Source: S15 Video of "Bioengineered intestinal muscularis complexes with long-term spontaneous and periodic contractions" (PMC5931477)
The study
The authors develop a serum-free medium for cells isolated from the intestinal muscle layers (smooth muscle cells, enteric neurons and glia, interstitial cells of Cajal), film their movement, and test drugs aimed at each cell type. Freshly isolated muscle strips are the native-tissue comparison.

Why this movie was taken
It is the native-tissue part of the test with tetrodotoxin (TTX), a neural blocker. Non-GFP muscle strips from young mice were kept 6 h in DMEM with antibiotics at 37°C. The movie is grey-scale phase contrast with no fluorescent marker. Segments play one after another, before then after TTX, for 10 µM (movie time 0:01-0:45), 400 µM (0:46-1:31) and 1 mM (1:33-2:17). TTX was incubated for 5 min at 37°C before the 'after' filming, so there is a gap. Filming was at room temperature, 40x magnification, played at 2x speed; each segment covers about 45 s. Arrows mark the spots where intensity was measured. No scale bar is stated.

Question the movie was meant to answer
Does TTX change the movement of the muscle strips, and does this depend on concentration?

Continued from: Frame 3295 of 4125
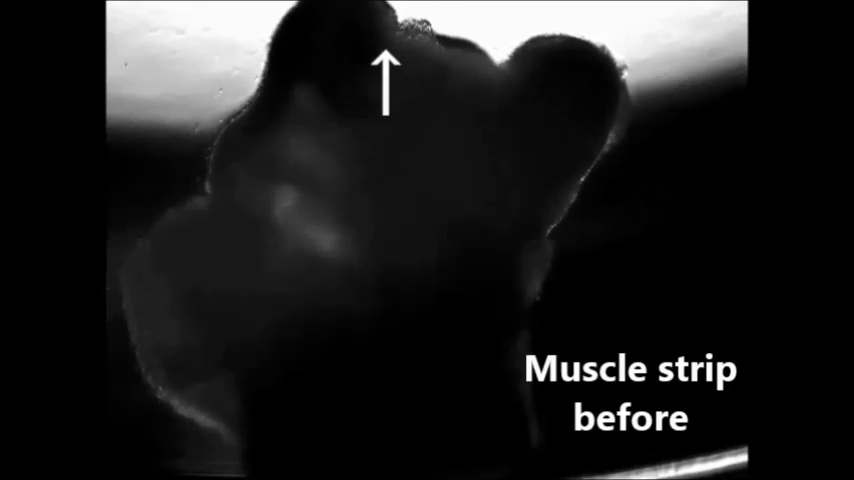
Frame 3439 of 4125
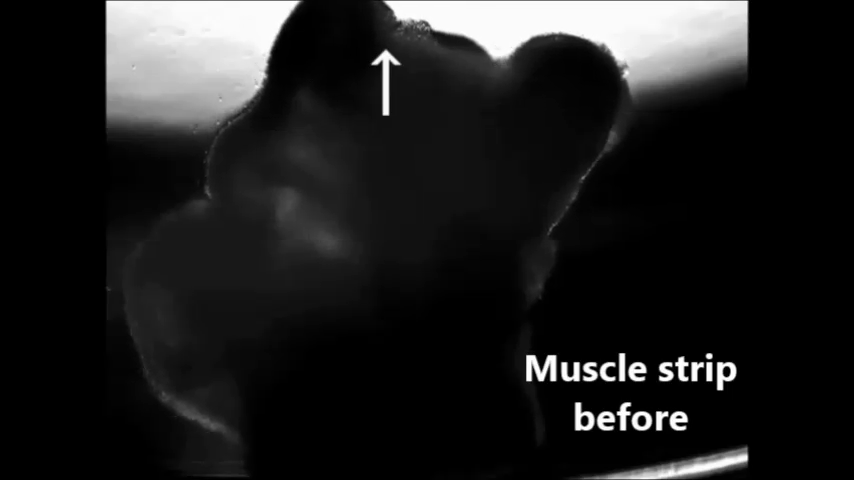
The third piece's smooth muscle is still beating at its cleft before the drug. Over about 10 s of real time the lobe beside the cleft falls back and returns four times, the granular material flattening and heaping up with it. The intervals run from about 2 to 3 s, close to the 2.3 s average earlier in this baseline, and the size of each movement varies. So the rhythm is established, but it is less even than in the second piece. ICC or intrinsic muscle pacing is plausible, with nerves not yet excluded.

A faint translucent patch deeper in the body dims and narrows as the lobe falls back, then partly recovers. The beat may therefore alter folding beyond the cleft, although shadowing could contribute. The lower body moves at about the same pace, so it is probably pulled or pushed by the same contractions, on top of a slow drift.

The cleft keeps the same range of movement to the end of this baseline, with no sign of rundown. After 1 mM TTX, a small reduction would be hard to tell from this variability between beats, but loss of the rhythm would not.

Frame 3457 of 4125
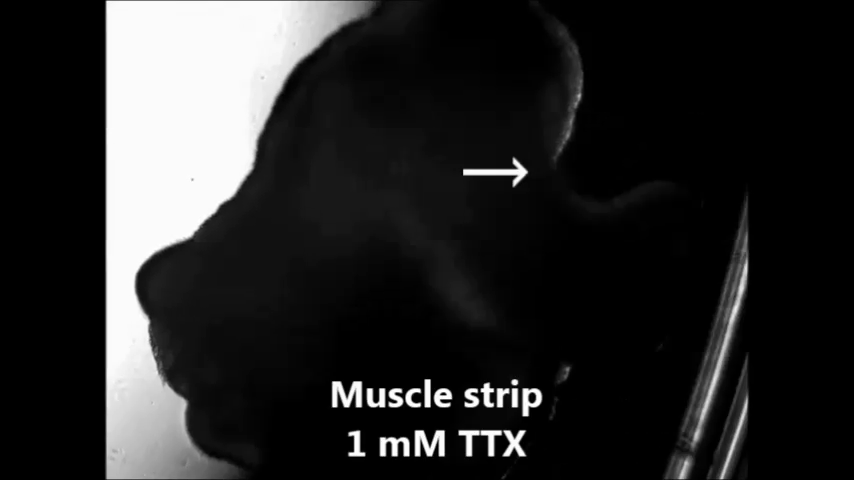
The third piece of muscularis has now had about five minutes in 1 mM TTX, but one view of it cannot show whether it still beats. Just before the cut, the undrugged tissue was still moving: within about 0.8 s of real time the lower lobe's margin edged outward while a particle just beyond it held still. That fits the lower body being pulled or pushed by beats elsewhere.

The tissue remains a compact, lobed mass, now turned and framed differently. Fuzzy material between two lobes on the brightly lit side may be the earlier granular cleft, but this match is uncertain. If it is right, the arrow, now at a cleft on the opposite side, marks a different region, and unequal local beating could mimic a drug effect.

Enteric axons near the surface should be silent. Poor penetration into the thick core remains possible, so renewed motion at thin margins would best support ICC or intrinsic muscle drive.

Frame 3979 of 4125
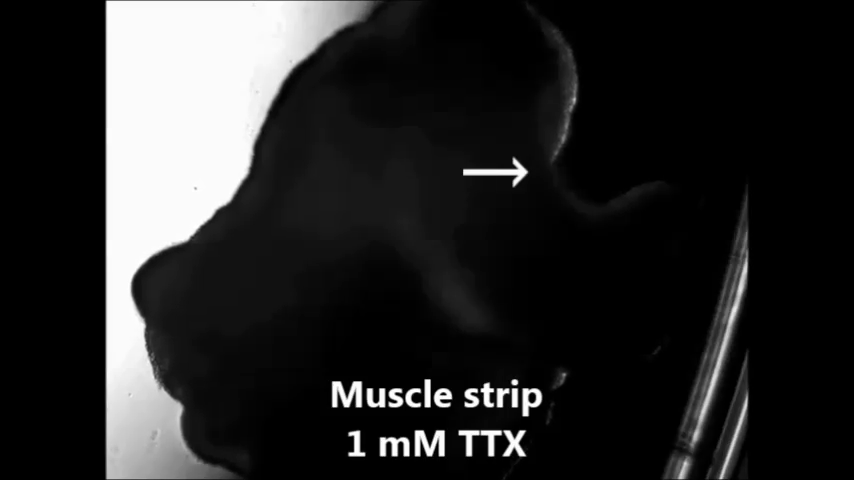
The third piece of muscularis has lost its regular beat in 1 mM TTX: the 2.3 s rhythm is not detectable at the arrow or along the margins over roughly 35 s of real time. The tissue is not motionless, however. It shifts as a whole at irregular moments, most clearly out and back over the first 5 s and again about 20 s in, with slower wandering between. The lobes keep their spacing almost exactly during these shifts, unlike the baseline cleft, where one lobe repeatedly moved in on its neighbour. The far shoulder of the arrow's cleft moves less, so that cleft changes shape slightly.

Particles near the free margin travel with the tissue while the vessel wall holds. That fits a loosely held mass carried by the fluid. A contraction hidden in the dark core, dragging the whole piece and the nearby fluid, would look similar, so occasional weak beats cannot be excluded.

Loss of the rhythm points to ICC pacing or the muscle's response to it. Because beating survived 400 µM, an off-target effect or fading of this piece is likelier than loss of nerve drive, although resistant sodium channels not fully blocked at 400 µM could also contribute. The piece has also been turned, so a still-active region may be out of view.

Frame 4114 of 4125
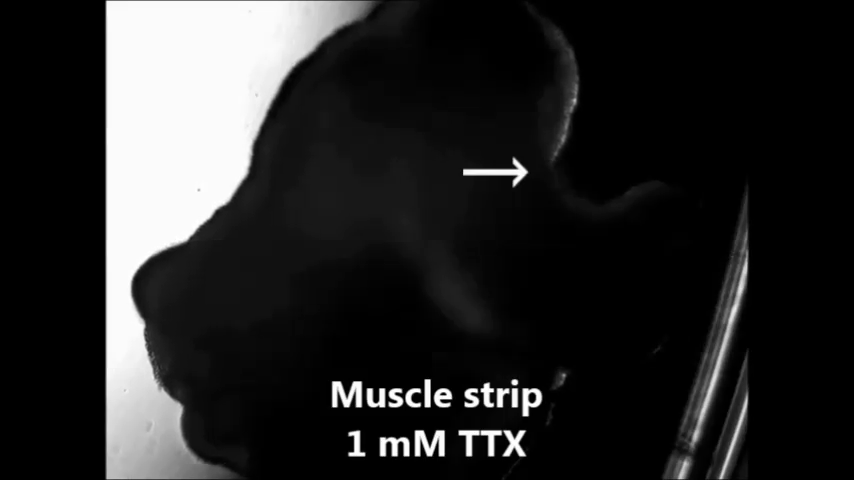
The third piece of muscularis still shows no regular beat in 1 mM TTX, and its movements become smaller. Over about 9 s of real time the lobes drift and jog by only a fraction of the earlier shifts, keeping their spacing, while a nearby particle drifts as well. Neither the cleft at the arrow nor the lobes flanking the granular material show a repeated contraction and return. A 2.3 s rhythm as large as the baseline cleft movement should have been visible three or four times, provided that region is in view. Weak beats in the dark core could still be hidden.

No sustained tightening or broad spreading appears, so muscle locked in contraction is unlikely. More probably, slow waves are not triggering enough calcium entry, or pacemaking itself has failed. Since beating survived 10 and 400 µM, loss of nerve spikes is an unlikely cause; an off-target effect on ICC or muscle fits better. However, the piece was turned, and no vehicle control or washout is shown, so cooling, handling or rundown cannot be separated from dose.

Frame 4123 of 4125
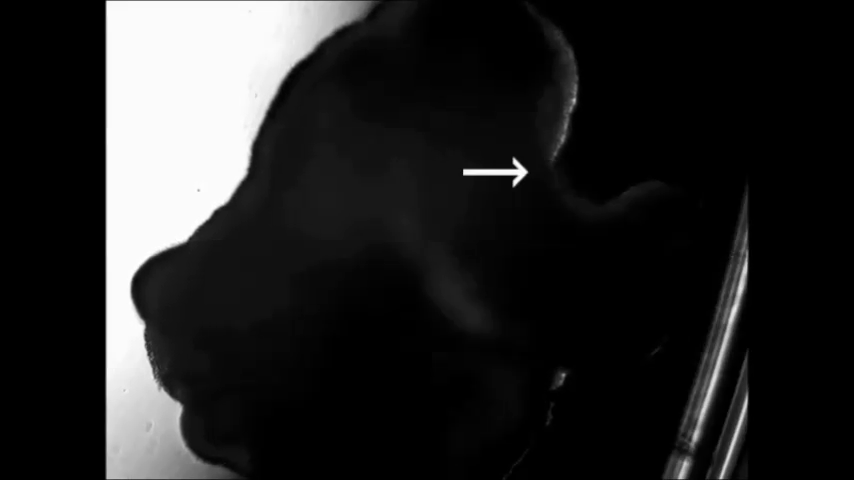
The third piece of muscularis does not visibly move in its last 0.6 s or so of filming in 1 mM TTX. The arrow's cleft, the lobes flanking the granular material and the faint translucent band deep in the body all hold their positions. This is only a fraction of its 2.3 s baseline beat, so it adds little to the missing rhythm over the preceding 9 s.

Across the movie, the first two pieces kept beating at 10 and 400 µM, though more slowly than before, so enteric nerve spikes are probably not needed for this movement. ICC pacing or intrinsic muscle excitability, with calcium entry, remains the likeliest drive. Only the 1 mM piece lost its rhythm. That fits an apparent concentration dependence, but more likely through an off-target action on ICC or muscle than through further nerve block. Each dose was tried on one piece in this movie, and this one was turned between recordings, so rundown, handling or a lost view of the active region could also explain the change.

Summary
The intestinal muscularis beats by itself after six hours in medium. ICC slow waves or intrinsic muscle excitability probably open L-type calcium channels, and the resulting myosin activity shortens coupled smooth muscle. Enteric nerves normally adjust this rhythm; TTX should silence their spikes.

- 10 µM (0:01-0:46): The first strip puckered and relaxed every 3.1 s of real time before the drug. After TTX (from 0:23) its tip and side lobe still made large, reversible excursions, now about every 3.8 s and often in unequal pairs.
- 400 µM (0:46-1:31): The second piece made smaller movements, every 3.0 s at baseline. In TTX (from 1:09) its marginal bulge kept emerging and sinking, regularly and about as far, but every 4.0 s.
- 1 mM (1:32-2:17): The third, thicker piece beat mainly beside a cleft, about every 2.3 s. In TTX (from 1:55) that rhythm was gone; the mass only shifted irregularly as a whole, together with nearby particles.

No individual cell type, membrane voltage or calcium signal was visible.

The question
Partly answered. Movement clearly persists at 10 µM (frames 1216, 1360) and 400 µM (frames 2593, 2746), so nerve spikes are probably not required for it. Its size is not clearly reduced, but the interval is about a quarter longer at 10 µM and a third longer at 400 µM. At 1 mM the regular baseline beat (frames 3295, 3439) is no longer detectable (frames 3979, 4114). That fits a concentration-dependent effect, more likely off-target on ICC or muscle than further nerve block.

It is not proof: one piece is shown per dose, the 1 mM piece was turned so that the arrow marks another region, occasional weak contractions there cannot be excluded, and no vehicle, time control or washout is shown.

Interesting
1. Slower beats in TTX. Both surviving pieces slowed, from 3.1 to 3.8 s and from 3.0 to 4.0 s. I am confident in the measurement, less in the cause: lost nerve input, blocked resistant sodium channels or cooling could each do it. Filming at 37°C with vehicle and washout would separate these.

2. Tissue outlasts cultured cells at 400 µM. In the companion movie of cultured muscularis cells, a regular 2.6 s beat is no longer detectable after 400 µM TTX, yet the strip kept beating. The toxin may penetrate thick tissue poorly, or cultured cells may depend more on a TTX-blocked current. Confidence in the cause is low; longer incubation of thin strips would test it.

3. Steady pace, unequal strength. At 10 µM the first strip's deepest relaxations tended to follow every second contraction, and a weaker beat fell between two strong ones at even 3.7 s intervals (frames 1216-1360). The pacemaker may fire regularly while excitation sometimes spreads incompletely. A second piece in the same dish moved with variable timing relative to the strip, suggesting its own pacing. Mapping calcium waves alongside edge motion, with and without gap-junction or Ano1 block, would test both ideas.

